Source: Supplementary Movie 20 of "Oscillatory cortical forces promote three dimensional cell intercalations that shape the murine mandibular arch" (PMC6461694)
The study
The authors image live, intact mouse embryos at about embryonic day 9 to 9.5 and ask how the mandibular part of the first branchial arch, a core of mesenchyme covered by a one-cell-thick epithelium, gets its shape. They compare its middle (waist) and distal (bulbous) regions, and measure cell movements, forces at the cell cortex and cytosolic calcium.

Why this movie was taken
It is one of a pair (Movies 19 and 20) filming calcium in mesenchymal cells of the middle and distal arch without a mutation under test. From the order in the text this one is probably the distal region, but its own legend was not available. Red is X-rhod-1, a dye whose fluorescence reports cytosolic calcium. Single panel, single confocal plane. The printed clock (h:min:s) runs from 00:00:00 to 00:20:00; 11 frames, so about 2 min apart. No scale bar is visible; cell outlines are not separately marked.

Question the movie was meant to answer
Does the calcium signal in these mesenchymal cells change over 20 min, and if so how much and where?

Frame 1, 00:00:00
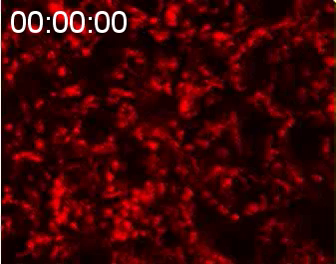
Mesenchymal cells in the core of the mandibular arch, many of them probably neural crest-derived, are packed loosely enough to exchange neighbours, and their rearrangements help set whether the arch stays narrow or becomes bulbous. Cells of this kind generally keep cytosolic calcium low by pumping it out or into the ER. Brief entry through membrane channels, some of them stretch-sensitive, or release from stores raises it, and calcium–calmodulin can then activate myosin light chain kinase and tense the actomyosin cortex. The experiment asks whether calcium here fluctuates over 20 min, as it might if it drove cycles of cortical contraction.

At the start the X-rhod-1 signal is uneven within and between cells. It sits in puncta, short rods and curved strands, several bordering dark rounded areas that are probably nuclei, with denser clusters in some neighbourhoods. A purely cytosolic indicator should look more diffuse. Rhod-type dyes are positively charged when loaded as esters and often collect in mitochondria, so much of this pattern may be perinuclear organelles, or uneven loading, rather than local cytosolic calcium. A single frame gives no baseline, so bright spots cannot yet be called active. The useful evidence will be the same spots rising and falling while their neighbours do not.

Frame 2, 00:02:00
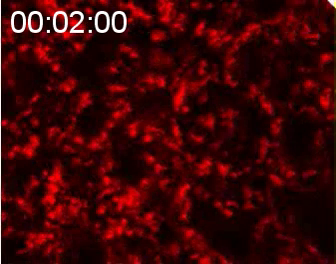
The mesenchymal cells show no clear whole-cell calcium rise over these two minutes, and the average signal is unchanged. What changes is the arrangement of the labelled structures inside them. The brightest neighbourhoods at the start are still the brightest, so the differences between cells look more like stable dye content or resting level than brief spikes.

Within that stable pattern, short rods and puncta bend, break up or gather into clumps: one rod beside a dark, probably nuclear, area is replaced by a compact cluster. On the sparser side, a V-shaped chain of spots along another dark area loses about a quarter of its signal while its surroundings do not dim. Mitochondria commonly move and change shape within minutes, so this modestly strengthens the idea that much of the X-rhod-1 signal is in organelles. The whole tissue also shifts together by about a sixth of a nuclear width, and a small focus change could make single puncta appear or vanish. Calcium transients lasting seconds could fall unseen between frames.

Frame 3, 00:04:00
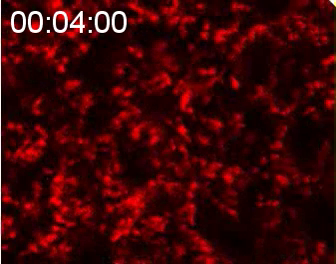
The mesenchymal cells still show no whole-cell calcium rise: no cell or group brightens together, and the brightest neighbourhoods are the same for a third frame. This does not by itself show that pumping and entry are balanced. In cultured endothelial cells, a clear cytosolic transient raised mitochondrial X-rhod-1 by only about 15% (PMC3473031), a step that could be lost here among moving organelles. So a large cytosolic rise is unlikely, but a modest one could be hidden.

The labelled structures keep rearranging. A dense clump beside one large dark, probably nuclear, area stretches into a slanted band along its edge, while scattered puncta near another cell line up in a short row. On the sparser side, the chain of spots loses more of its signal, mostly from one arm. Such reshaping fits organelles moving along microtubules or being carried by slight cell deformation. The tissue as a whole moves back most of the way toward its starting place, so its motion is partly a wobble rather than a steady drift, and isolated spots that appear or fade may simply have crossed the focal plane.

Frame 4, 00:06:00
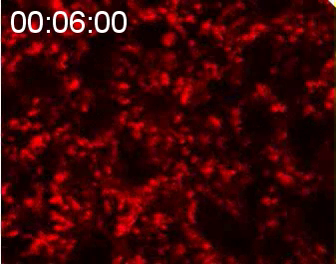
The mesenchymal cells again show no cell-wide calcium rise: the neighbourhoods rich in X-rhod-1 signal stay rich, the larger dark, probably nuclear, areas stay dark, and the average signal does not change. That excludes a large shared response in these two minutes, but not small ones in single cells, which the organelle-like pattern could hide.

Within cells, the labelled organelles keep redistributing. In one crowded neighbourhood, a nearly continuous column of signal separates into clumps and slanted rods. Nearby, a broad patch condenses into two compact spots, and fainter pieces now form a curved strand along the edge of a dark area. Tissue drift in this interval is small, so it cannot explain all of this. Mitochondria being transported, or tilting through the thin focal plane, probably can.

On the sparser side, the chain of spots along its dark area is now reduced to a faint streak. A compact spot also appears elsewhere where there was only dim signal before. It could be a local calcium rise, but without brightening of the surrounding cell, an organelle entering focus is at least as likely.

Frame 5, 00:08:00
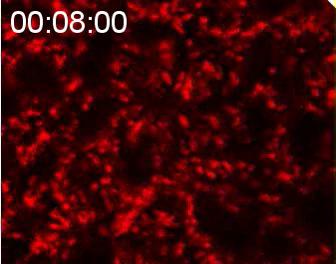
The mesenchymal cells still show no cell-wide calcium rise. The signal-rich neighbourhoods and the large dark, probably nuclear, areas persist, so local X-rhod-1 changes again look more like redistribution than a shared response.

The clearest change is beside one dark area, where a branched, partly diffuse patch becomes a more compact slanted band. On its other side, a continuous strand gives way to a clump and separate short pieces. Close by, a pair of rods meeting in a V keeps its shape and brightness. A free cytosolic calcium microdomain would be unlikely to hold such an outline for two minutes, so this strengthens the case for dye in organelles, probably mitochondria. Because one structure stays intact while its neighbours reorganise, uniform drift or a uniform focus change is a poor full explanation, although local tilt remains possible.

Mitochondrial transport or clustering is my best guess. Neither cortical contraction nor its calcium trigger can be read from this signal.

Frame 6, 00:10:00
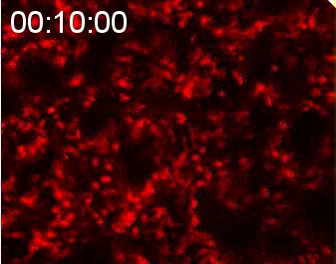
Halfway through, the mesenchymal cells still show no cell-wide calcium rise, so any sustained change over ten minutes must be small or hidden by the dye's organelle-like pattern.

Beside the large dark, probably nuclear, area, the slanted band that had condensed by 8 min now comes apart: its bridge thins, leaving one clump away from the dark area and a chain of spots along its edge. On the opposite edge, a lone rod gains a second arm and becomes an arch. This perinuclear arrangement fits mitochondria, which could be separating by transport or fission, though tilt through the plane could also part them. Three nearby compact spots keep their spacing and brightness, so the change is local.

Elsewhere, a dense cluster broadens into a rounded patch with a more diffuse interior. This could be a small local calcium rise, but its neighbours do not follow, and slightly defocused organelles would look similar. It needs to persist or decay in place to count.

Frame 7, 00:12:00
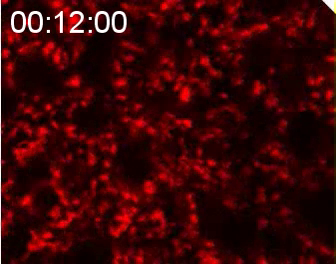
The mesenchymal cells still show no cell-wide calcium rise at 12 min, and the one candidate local rise has not lasted. The rounded patch whose interior looked diffuse at 10 min has lost that haze, leaving a compact bright spot at its margin. A brief calcium rise could decay this way, but another hazy patch, beside the large dark, probably nuclear, area, also resolves into separate spots over the same interval. Organelles dispersing or coming into sharper focus explain both more simply.

Around that dark area, the labelled organelles become more fragmented. The arch on one edge splits into two clumps, and the chain on the opposite edge breaks up, leaving a rounded, bright body and a separate neighbour. The nearby compact spots roughly keep their arrangement, although some lengthen. Mitochondria rounding up or dividing would fit, but a single plane cannot exclude tilt. The brighter body alone is weak evidence for more calcium, because the same dye gathered into less space would also look brighter.

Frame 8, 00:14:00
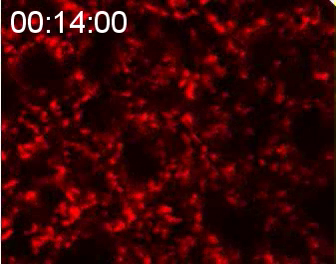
The mesenchymal cells still show no cell-wide calcium rise at 14 min. Instead the average signal slips by about 4%, most on the sparser side, as the whole tissue shifts by about a sixth of a nuclear width. A slight change of plane with that shift could explain the loss as well as lower calcium.

The fragmentation seen around the large dark, probably nuclear, area does not continue as a one-way trend. Below it, the dense slanted cluster parts into a short rod and a separate curved piece, and a nearby hook becomes two rods. Yet on another side, scattered spots give way to a nearly continuous slanted chain, and a long, faint strand appears farther out. Mitochondria probably account for both, through transport, fission and fusion, or by tilting through the plane.

The rounded, bright body from 12 min is now notched and somewhat dimmer. That weakens the case for mitochondria rounding up, since lasting swelling should not open out so soon; reorientation or two overlapping organelles fits better. A brief local calcium rise could also have faded, but the shape changed along with the brightness, so X-rhod-1 cannot separate the two here.

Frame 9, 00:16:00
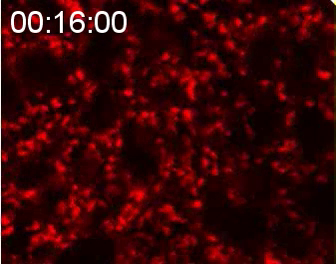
The mesenchymal cells show no cell-wide calcium rise at 16 min. The same neighbourhoods are rich in X-rhod-1, but the average signal is now about a tenth below its starting level. The labelled spots that remain are no dimmer; there are fewer of them. That fits organelles leaving the plane better than a general fall in calcium or bleaching, which should dim every spot.

Within cells, the labelled organelles both break up and rejoin. The long, faint strand that appeared at 14 min is replaced by a short rod, a curved piece and a compact spot, while a hook with a diffuse tail shortens to one bright body. Below the large dark area, by contrast, the short rod and curved piece come together as an elongated ring with an open centre. Mitochondrial fission and fusion could do this, but so could a network tilting through the plane. The strand's short life favours tilt or rapid remodelling over a lasting change.

The dim area beneath the former strand, possibly a nucleus, carries slightly more haze. A true calcium rise should spread diffusely like this, but defocused organelles could look the same, and it is no brighter than at 12 min.

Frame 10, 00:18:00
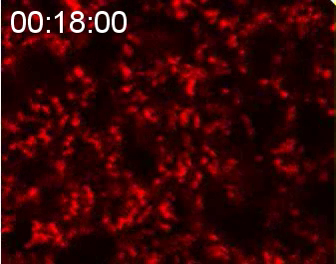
The mesenchymal cells still show no cell-wide calcium rise at 18 min, and the slight haze I flagged over a dim, possibly nuclear, area has not built up: that area now looks as dark as before or darker. A sustained rise there is therefore unlikely, though a brief one between frames remains possible.

The labelled organelles, probably mitochondria, now join as well as separate. Below the large dark area, the ring-like cluster opens into slanted, roughly parallel rods, and the compact spot above it draws out into a short band. Beside it, a loose patch narrows to a thin curved strand, while a row of spots next to that strand keeps its order. Transport, fusion and fission, or tilt through the plane, could produce this mixture.

On the opposite side, a diffuse patch becomes a smaller, brighter body. Its surroundings do not brighten with it, so gathering or refocusing of dye-filled organelles explains it at least as well as local calcium.

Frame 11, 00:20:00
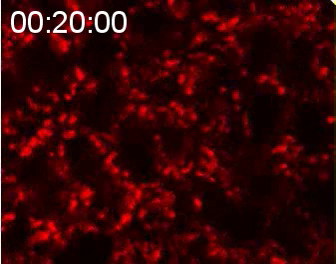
The mesenchymal cells end the 20 min without a visible cell-wide calcium rise. Instead this interval brings the largest overall loss of the movie: the average X-rhod-1 signal falls by about 7% and roughly one in six labelled spots disappears, while those left stay about as bright. A shared fall in calcium, or bleaching, should dim every spot; losing some and sparing others fits organelles, probably mitochondria, passing out of the focal plane or dispersing. The hazy, possibly nuclear, area beside the large dark one is now clearly dark.

The remaining organelles line up along the edges of dark, probably nuclear, areas: loose clumps gather into a slanted chain of bright bodies, and separate spots form a more continuous curve around a neighbouring dark area. Between them, a compact spot gives way to haze while two columns below shorten into clumps. Transport or tilt through the plane fits these opposite changes better than a shared calcium signal.

What this movie supports is narrow: no large, sustained, synchronous rise. Brief transients, or small fluctuations within single cells, would need faster sampling and intensity traces from tracked cells.

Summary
Mesenchymal cells generally keep cytosolic calcium low; entry through channels or release from stores raises it, and calcium–calmodulin can then activate myosin and tense the cortex. In this movie no cell or group visibly brightened as a whole between 0 and 20 min. The X-rhod-1 signal stayed in puncta, rods and strands around dark, probably nuclear, areas, so much of the dye is probably in mitochondria, where X-rhod-1 has been used as a mitochondrial calcium probe in other cells (PMC3473031).

Those structures rearranged between frames, beyond the tissue's own drift of about 0.4 nuclear width. A band beside one dark area condensed by 8 min, came apart at 10 and fragmented at 12, yet chains formed at 14 and 20 min. The candidate local rises, a hazy patch at 10 min and faint haze at 16, had gone by the next frame.

The overall signal drifted down: about 4% by 10 min and 19% by 20 min, with the steepest step at the end. Dense and sparse neighbourhoods lost similar fractions, and their ranking largely held. Labelled spots became fewer (by roughly a quarter) but hardly dimmer, which points to structures leaving the plane more than to bleaching or a general fall in calcium. An early local example is a chain of spots on the sparse side, reduced to a streak by 6 min.

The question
Partly. The movie shows no large, sustained, synchronous calcium rise. Following nucleus-sized areas with drift removed, a one-frame local rise of about 30% would usually have stood out, but one of 15% would not, and mitochondrial X-rhod-1 rose only about 15% during cytosolic transients in endothelial cells (PMC3473031). Local signal does change in every interval, mostly as rearrangement around dark areas, with a net loss after 10 min. I cannot say how much of that is calcium, because organelle-like dye, movement through a single plane and the lack of cell outlines confound brightness. Transients shorter than 2 min could be missed. The paired movie shows local changes of similar size; its signal also falls, by 14 min, with a tissue shift, but then recovers, so neither movie alone shows by eye a regional difference in calcium.

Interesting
First, the labelled organelles split and rejoin within minutes (8–14 and 18–20 min). This could be mitochondrial transport, fission and fusion. I am fairly confident that the signal is organelle-like, but less so about the mechanism, since tilt would look similar. A mitochondrial marker with fast z-stacks, and inhibition of Drp1, would test it.

Second, neighbourhoods differ persistently in signal. Cells may differ in mitochondrial content, resting calcium or dye loading; my confidence in the difference is fairly high and in its cause low. A ratiometric, genetically encoded cytosolic sensor with a membrane marker would separate these.

Third, the late loss removes some labelled spots and spares others while dark areas take up more of the plane. Tissue moving in depth is my first guess, with moderate confidence; cells shifting past one another, or mitochondria dispersing, are alternatives. Nuclear and membrane reporters followed in three dimensions would decide. One large dark area on the sparse side that seems to spread by 16–20 min was already dark at the start and moved with the tissue, so it is not evidence for a newly arriving nucleus or a rounding cell.

